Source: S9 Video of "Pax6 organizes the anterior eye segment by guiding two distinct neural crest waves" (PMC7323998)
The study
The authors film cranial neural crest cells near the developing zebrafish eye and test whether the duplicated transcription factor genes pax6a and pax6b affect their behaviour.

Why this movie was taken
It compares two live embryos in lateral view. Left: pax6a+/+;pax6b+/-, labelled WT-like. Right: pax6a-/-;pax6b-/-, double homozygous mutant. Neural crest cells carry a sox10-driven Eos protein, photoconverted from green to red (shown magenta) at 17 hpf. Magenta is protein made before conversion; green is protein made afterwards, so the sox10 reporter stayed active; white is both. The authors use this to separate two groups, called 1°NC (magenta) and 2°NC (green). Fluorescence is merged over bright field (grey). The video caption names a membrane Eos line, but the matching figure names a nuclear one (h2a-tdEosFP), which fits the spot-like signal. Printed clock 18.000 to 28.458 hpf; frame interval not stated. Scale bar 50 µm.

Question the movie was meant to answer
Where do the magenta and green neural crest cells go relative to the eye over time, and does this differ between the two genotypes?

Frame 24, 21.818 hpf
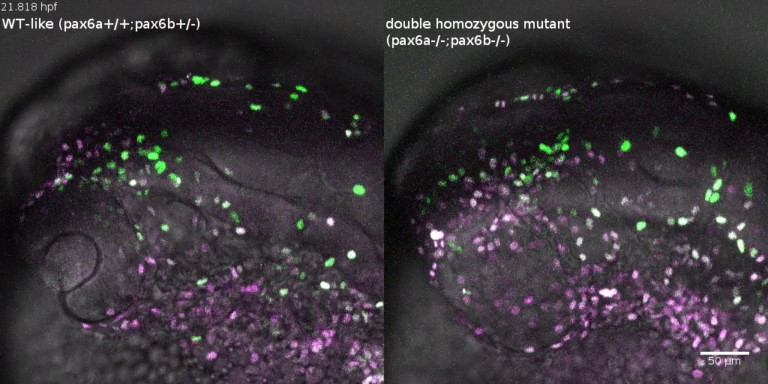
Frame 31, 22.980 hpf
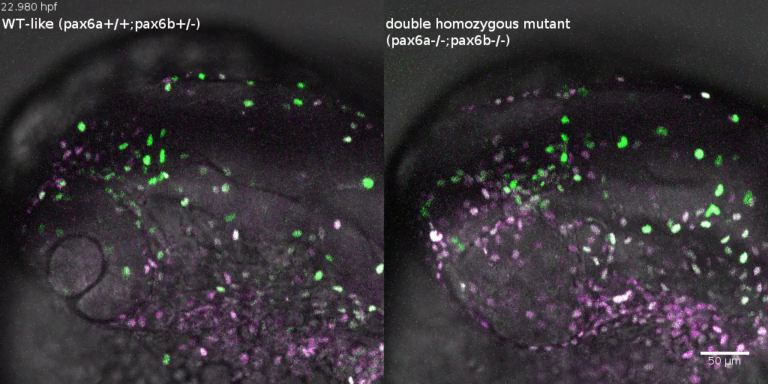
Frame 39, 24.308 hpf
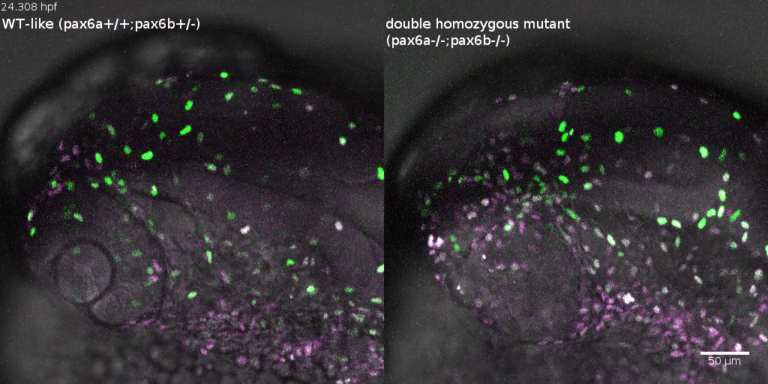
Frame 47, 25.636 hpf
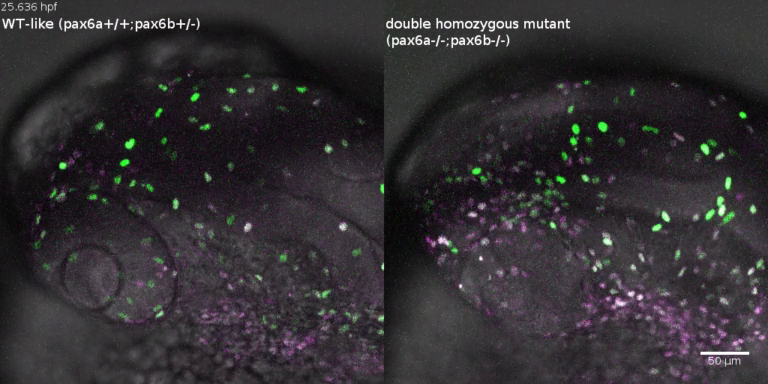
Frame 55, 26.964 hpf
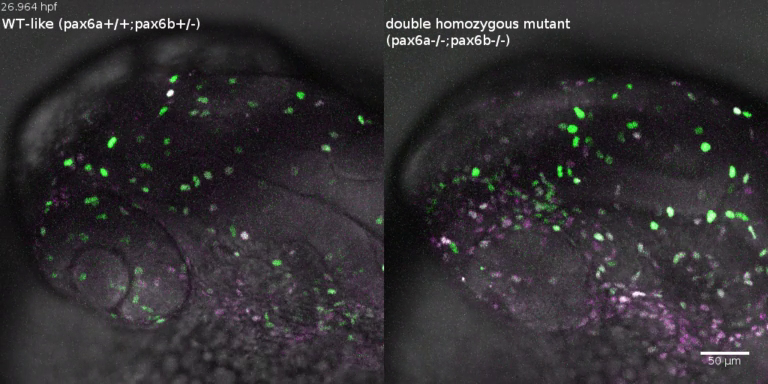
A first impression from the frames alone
The WT-like eye moves back toward the crest while the mutant eye does not clearly do so. Seen: the WT-like lens shifts backward by very roughly 40 µm between about 21 and 28.5 hpf, and more of the cup becomes visible behind it. The mutant eye's rear margin shows no comparable backward shift. Inference: part of the gain of 2°NC within the WT-like eye outline could come from the eye growing or moving beneath the cells, rather than only from cells moving onto it. The difference could arise from optic cup morphogenesis, head flexure or specimen rotation. The notes use backward drift to argue for active forward migration of individual cells, but not as a contributor to the genotype difference.

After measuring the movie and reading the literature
Both embryos' eyes slide backward, not one
In one normal-like and one mutant fish embryo, both eyes slide backward in the head as crest cells arrive; the sliding explains only a minor part of the normal-like eye's gain in cells, although the mutant eye's smaller outline does lower its cell count.

As neural crest cells spread over the zebrafish eye, the eye itself moves. The first reader saw the WT-like eye slide backward, thought the mutant eye did not, and asked whether this helps create the published difference. The limits come first: one embryo per genotype, projected images, hand-drawn outlines, and no second mutant movie.

The WT-like half is right. Between 21.2 and 28.5 hpf the lens edge moves back 41 µm and the rear rim 59 µm, while the mid/hindbrain moves about 5 µm. Injected drift was recovered in both panels, so this is the eye moving in the head.

The mutant half is wrong in kind. Its rear rim moves about 42 µm in the clearest band (a second band is insecure) and its front rim 38 µm; flow gives 26 µm for the eye against 8 for the brain. So 2 of 2 eyes move back, the mutant's less. A shrinking outline and the missing lens hide it.

Does motion make the phenotype? In the WT-like, early cells under the late eye give 6.4 green nuclei, late cells under the early eye 12.0, the real late count 17.5, from 5.6. Eye geometry takes 27% of the gain (13-36%), or 19-40% across colour rules. Moving the mutant outline as the WT-like eye moved adds about 0 to 1.4 cells.

One test went against my first reading. With the whole WT-like outline the mutant cells count 7.8 instead of 3.2, and with the mutant outline the WT-like cells count 9.8 instead of 17.4. Size, shape and position of the outline thus carry roughly 33-46% of the late count difference. The density of green cells still differs threefold, the cluster visibly persists, and morphant eyes of near-normal drawn size and pax6b single mutants also lack 2°NC entry. So eye size lowers the count, but the migration defect stands. Of 5 tracked WT-like crossings, 3 owe about as much to rim as to cell; cell speeds at the rear rim need an eye frame.

S2, wild type, repeats the direction weakly.

The authors knew of the movement: their published reply describes backward eye movement after 17 hpf as optic cup morphogenesis (its figure could not be opened), and cup rotation at 24-36 hpf is also in print. What I did not find in print is the mutant's motion and the share of geometry in the counts. What moves the eye is untested. This is a caution for tracks drawn on static outlines, not a new phenomenon.

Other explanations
1. Eye sweeping under static cells is the main cause of the gain: about 5%. Early cells under the late eye 6.4 against 17.5. As a minor share (19-40% by threshold): supported in this one embryo.
2. Mutant eye does not move: rejected in this embryo.
3. Smaller mutant outline lowers the count: supported in part, 33-46% of the late count difference. Against it as the cause of the phenotype: threefold density difference; cluster seen persisting (Fig 7); in S12 F a pax6a/b morphant eye drawn about as large as its control has no 2°NC; pax6a+/+;pax6b-/- embryos, in which a lens is present (smaller, attached to the cornea), are affected in 5/5.
4. Stage drift: pure translation excluded (mid/hindbrain 5 and 8 µm). Small roll about the long axis adding to the WT-like change: about 15%, not excluded (ventral shift 15 µm).
5. Head retraction/flexure: forebrain front +12 and +4 µm, less than the eyes; about 30% that it explains some of the WT-like excess.

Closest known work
PMC7323998 with rebuttal s027 (opened, passages): nearest. Same backward eye movement in a normal embryo, used to explain apparent backward motion of proximal crest. Left as new: the mutant eye moves too (1 embryo), and the share of eye geometry in the cell counts (1 embryo per genotype). Kwan et al. 2012, cited there (not opened; abstract as quoted). PMC4337729 (opened, passages): epithelial flow round the rims, and cup rotation at 24-36 hpf citing Schmitt and Dowling 1994; no crest count. PMC7044464 (opened, passages): crest and optic cup filmed together 12.5-24.5 hpf; no pax6 comparison in the passages read. PMC7266958 (opened, passages): tracks sox10 and other periocular cells on the eye 24-48 hpf, mainly dorsal entry; no eye-frame correction in the passages read.

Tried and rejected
Stage drift. Mutant eye static. Eye motion alone producing the WT-like gain or, transplanted to the mutant, restoring it. My own first claim that geometry is irrelevant to the genotype difference: withdrawn after the outline swap. Rim-crossing statistics: 5 and 1 events, too few. All-nuclei counts: unusable, because proximal 1°NC lie inside the outline and fade; they give no WT-like gain (-0.8). Green calls also rise with time (WT-like 48 at frame 20 to 89 at frame 64), so part of the gain may be colour change rather than arrival. S6: no bright field.

